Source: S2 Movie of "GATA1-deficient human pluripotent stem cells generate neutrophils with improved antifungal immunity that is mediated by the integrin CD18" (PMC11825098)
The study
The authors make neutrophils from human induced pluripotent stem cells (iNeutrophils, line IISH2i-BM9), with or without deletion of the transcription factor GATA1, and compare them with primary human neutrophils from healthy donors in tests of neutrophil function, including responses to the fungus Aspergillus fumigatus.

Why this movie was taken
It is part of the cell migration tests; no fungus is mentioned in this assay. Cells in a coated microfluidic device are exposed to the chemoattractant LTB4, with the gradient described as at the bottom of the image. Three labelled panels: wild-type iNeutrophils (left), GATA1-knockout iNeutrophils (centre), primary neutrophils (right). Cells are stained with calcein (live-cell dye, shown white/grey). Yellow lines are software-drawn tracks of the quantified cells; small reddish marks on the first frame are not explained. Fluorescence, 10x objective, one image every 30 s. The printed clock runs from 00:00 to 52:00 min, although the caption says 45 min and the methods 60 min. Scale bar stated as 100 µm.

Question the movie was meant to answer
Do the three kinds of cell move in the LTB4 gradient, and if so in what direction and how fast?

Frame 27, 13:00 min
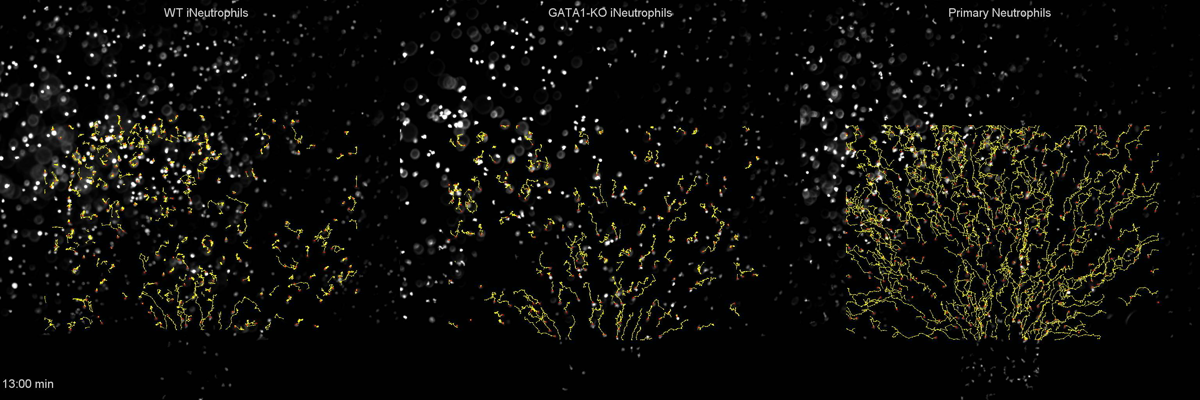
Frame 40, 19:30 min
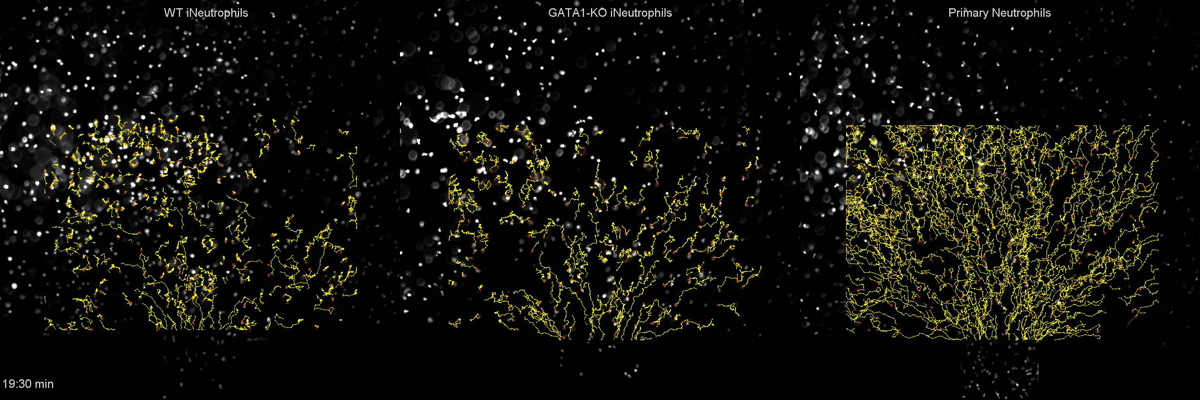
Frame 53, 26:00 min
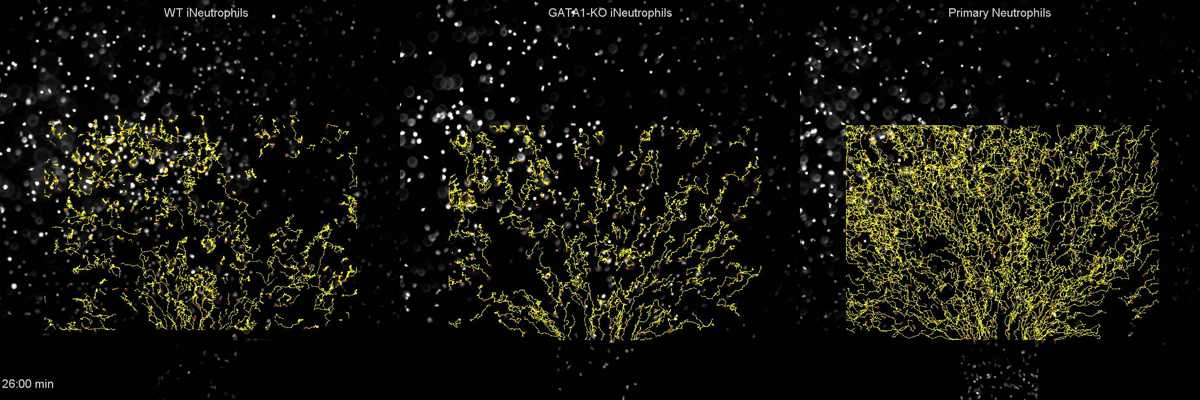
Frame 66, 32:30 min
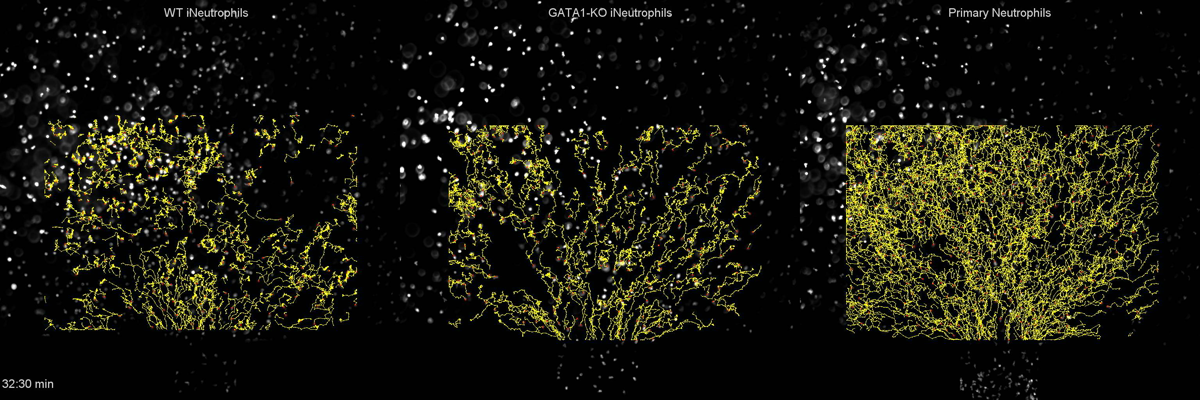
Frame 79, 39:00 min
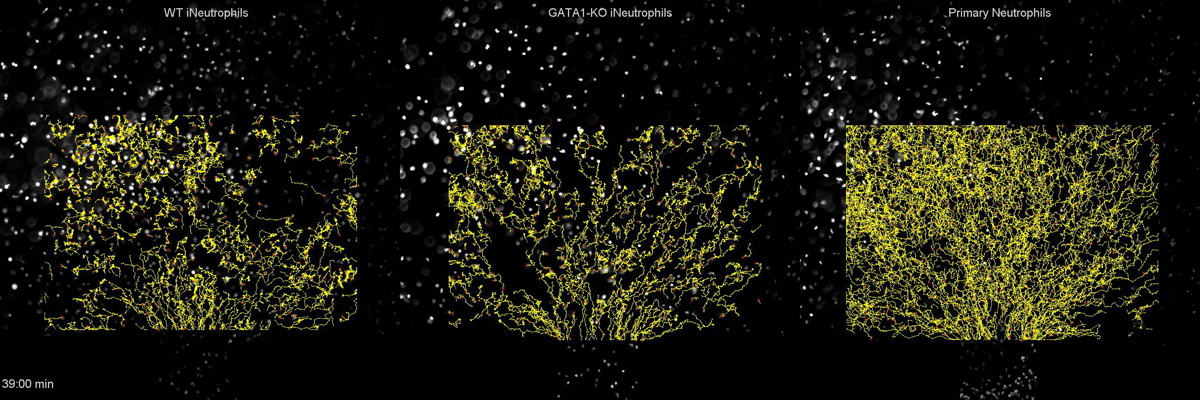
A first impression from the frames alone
Aim is lost at different times in the two good responders, and not near the opening in wild-type cells, so a single settling LTB4 gradient is a weak explanation. The tracks, as measured in the notes, show primary cells losing approach from about 15 min and knockout cells only from about 33 min, both without slowing, while wild-type cells near the opening still approach at 4 to 5 µm/min at 52 min. If the three lanes received LTB4 in the same way, a gradient that simply settled should blunt all of them at a similar time. The order (most active population first) instead fits a clock that starts with each population's response. Examples are BLT1 desensitisation, or LTB4 removed or flattened in proportion to the number of active cells. This corrects my earlier reading that the resemblance favours a shared gradient cause. Lane timing is not stated, so unequal loading remains possible.

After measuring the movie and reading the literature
Neutrophils lose aim as chemoattractant assay runs on
In one filmed lane per cell type, all three kinds of neutrophil steer towards LTB4 and then partly lose their aim, donor cells about 14 to 17 minutes before the two stem-cell-derived kinds; wild-type cells beside the opening do not lose theirs, and whether the gradient or the cells cause this was not tested.

The tests that would decide the cause, a tracer in each lane and fresh cells added late, cannot be run from these movies, and there is one lane per cell type. What follows about cause is inference.

The movie shows neutrophils in a chamber whose opening, at the bottom, leads towards the LTB4 source. I recovered the tracked positions and asked how well cells aim at the opening over time, using 864 wild-type, 700 knockout and 1,328 donor track fragments.

Aim is lost at different times. Donor cells are well aimed from the first frames (index 0.77) and lose half of their approach speed at 18.5 min. GATA1-knockout cells build up slowly and lose half at 33 min, a difference of 14 min [8, 19]. A measure without linking agrees.

The first reader's wild-type contrast is true only beside the opening. Within 160 µm wild-type cells show no loss (0.67 to 0.69; 31 and 27 fragments), while knockout cells lose 0.39 and donor cells 0.20. Taken over the whole panel, wild-type cells do fade, from 0.44 to 0.14, at a time not separable from the knockout.

Is a gradient cause weakened? Synchronous blunting of all lanes is ruled out. A gradient with a different effective start in each lane is not: delaying the donor curve by 13 min reproduces the knockout, by 20 min the wild type, and by 7 min the knockout in the other movie. That other lane of the same genotype fades 5.6 min earlier, so timing varies without any genotype difference. Methods state one addition of LTB4.

Several results speak against it. Flattening should spare the cells nearest the source, and it does so clearly only in the donor lane; the knockout lane leans the other way. Wild-type cells near the opening do not fade. Twenty minutes is long for a loading delay. The CD18-deficient lane does not fade, although it barely steers. These fit a clock tied to response, through receptor desensitisation or LTB4 removal. Yet donor cells beside the opening still hold 0.63 late on, and the knockout fades no sooner than the wild type. Departure of the best responders is not excluded.

The paper plots only 45-min averages and rose plots (Figs 4 and 7). The nearest known work found that neutrophil recruitment to fMLP ended as the gradient stabilised.

My judgement: lane-specific gradient evolution 45%, response-linked loss or LTB4 removal together 40%. The fading is of a known kind; its cause here is open.

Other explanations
(a) Response-linked loss, such as BLT1 desensitisation or saturation as LTB4 builds up, about 22%. For: earlier loss in the most vigorous lane; near the opening, loss in 2 of 2 stronger S2 lanes and none in WT; no fade in the CD18-deficient lane. Against: primary cells beside the opening, presumably at the highest LTB4, keep DI 0.63 (n=51) at 38–52 min and lose less there than far away; KO and WT half-loss times do not differ although KO steers better. Receptor state untested.

(b) LTB4 removed or remodelled by active cells, including relay LTB4, about 18%. For: primary lane is busiest; S3 KO has about twice the tracked cells of S2 KO in a similar area (about 325 v 165) and fades 5.6 min earlier. Against: WT has more tracked cells than KO yet fades no earlier; CD18-deficient lane has about 300 tracked cells and no fade, though these are poorly active. LTB4 untested.

(c) Early departure of the best responders, about 8%. For: about 50 cells in the primary channel by 35–40 min. Against: primary loss is largest beyond 320 µm (0.73→0.33, n=246/239). The decisive within-track test is underpowered: primary 0.59→0.43 (n=45, p=0.07), KO 0.50→0.39 (n=51, p=0.12), WT 0.32→0.27 (n=39, p=0.42); a check. Not excluded.

(d) Tracker artefact, about 3%: the unlinked measure agrees. Other or mixed causes, about 4%.

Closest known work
Nearest: PMC5507070 (Chandrasekaran 2017; opened, passages read). Human neutrophil recruitment to fMLP reservoirs ends at about 90 min, matching gradient stabilisation shown by fluorescence; the authors exclude scavenging, desensitisation and stop signals. Same: directed response fades in an unreplenished gradient. Differs: fMLP, counts into reservoirs, primary cells only. Left as new here: the fade in an LTB4 lane while cells still move, in iPSC-derived as well as donor cells, with different timing between lanes.

PMC5789854 (opened, passages): LTB4 mazes, highly directional migration, gradient over 3 h; no loss described in the passages read.
PMC4794234 (opened, passages): cells that break down attractant leave undirected cells behind; Dictyostelium and folate.
PMC3787577 (opened, passages): unmaintained gradients decay towards chemokinesis; smooth muscle.
PMC3897492 (opened, passages): opposing stable gradients; discusses desensitisation models.
PMC8262914 (opened, passages): LTB4 relay; background, with a retraction notice for the earlier version (title only).
The device paper (source ref 41) was not found.

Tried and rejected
My own first reading, that cells near the opening keep their aim in every lane, failed at matched distance: KO loses 0.39 and S3 KO 0.26 there. Drift or spliced frames: none seen. Mislinking: unlinked dot-pair measure agrees. ROI-border pile-up: excluded. Track age: no consistent effect. Within-track pairing: underpowered. Fewer moving cells: the moving-only index falls too (primary 0.76→0.41, KO 0.66→0.39). Pure time stretch: fits less well than a shift in 3 of 3. Half-loss time for the CD18-deficient lane: meaningless, as its curve is flat. Net speed in S3 KO falls clearly (6.8→3.9 µm/min), so 'without slowing' does not repeat there.

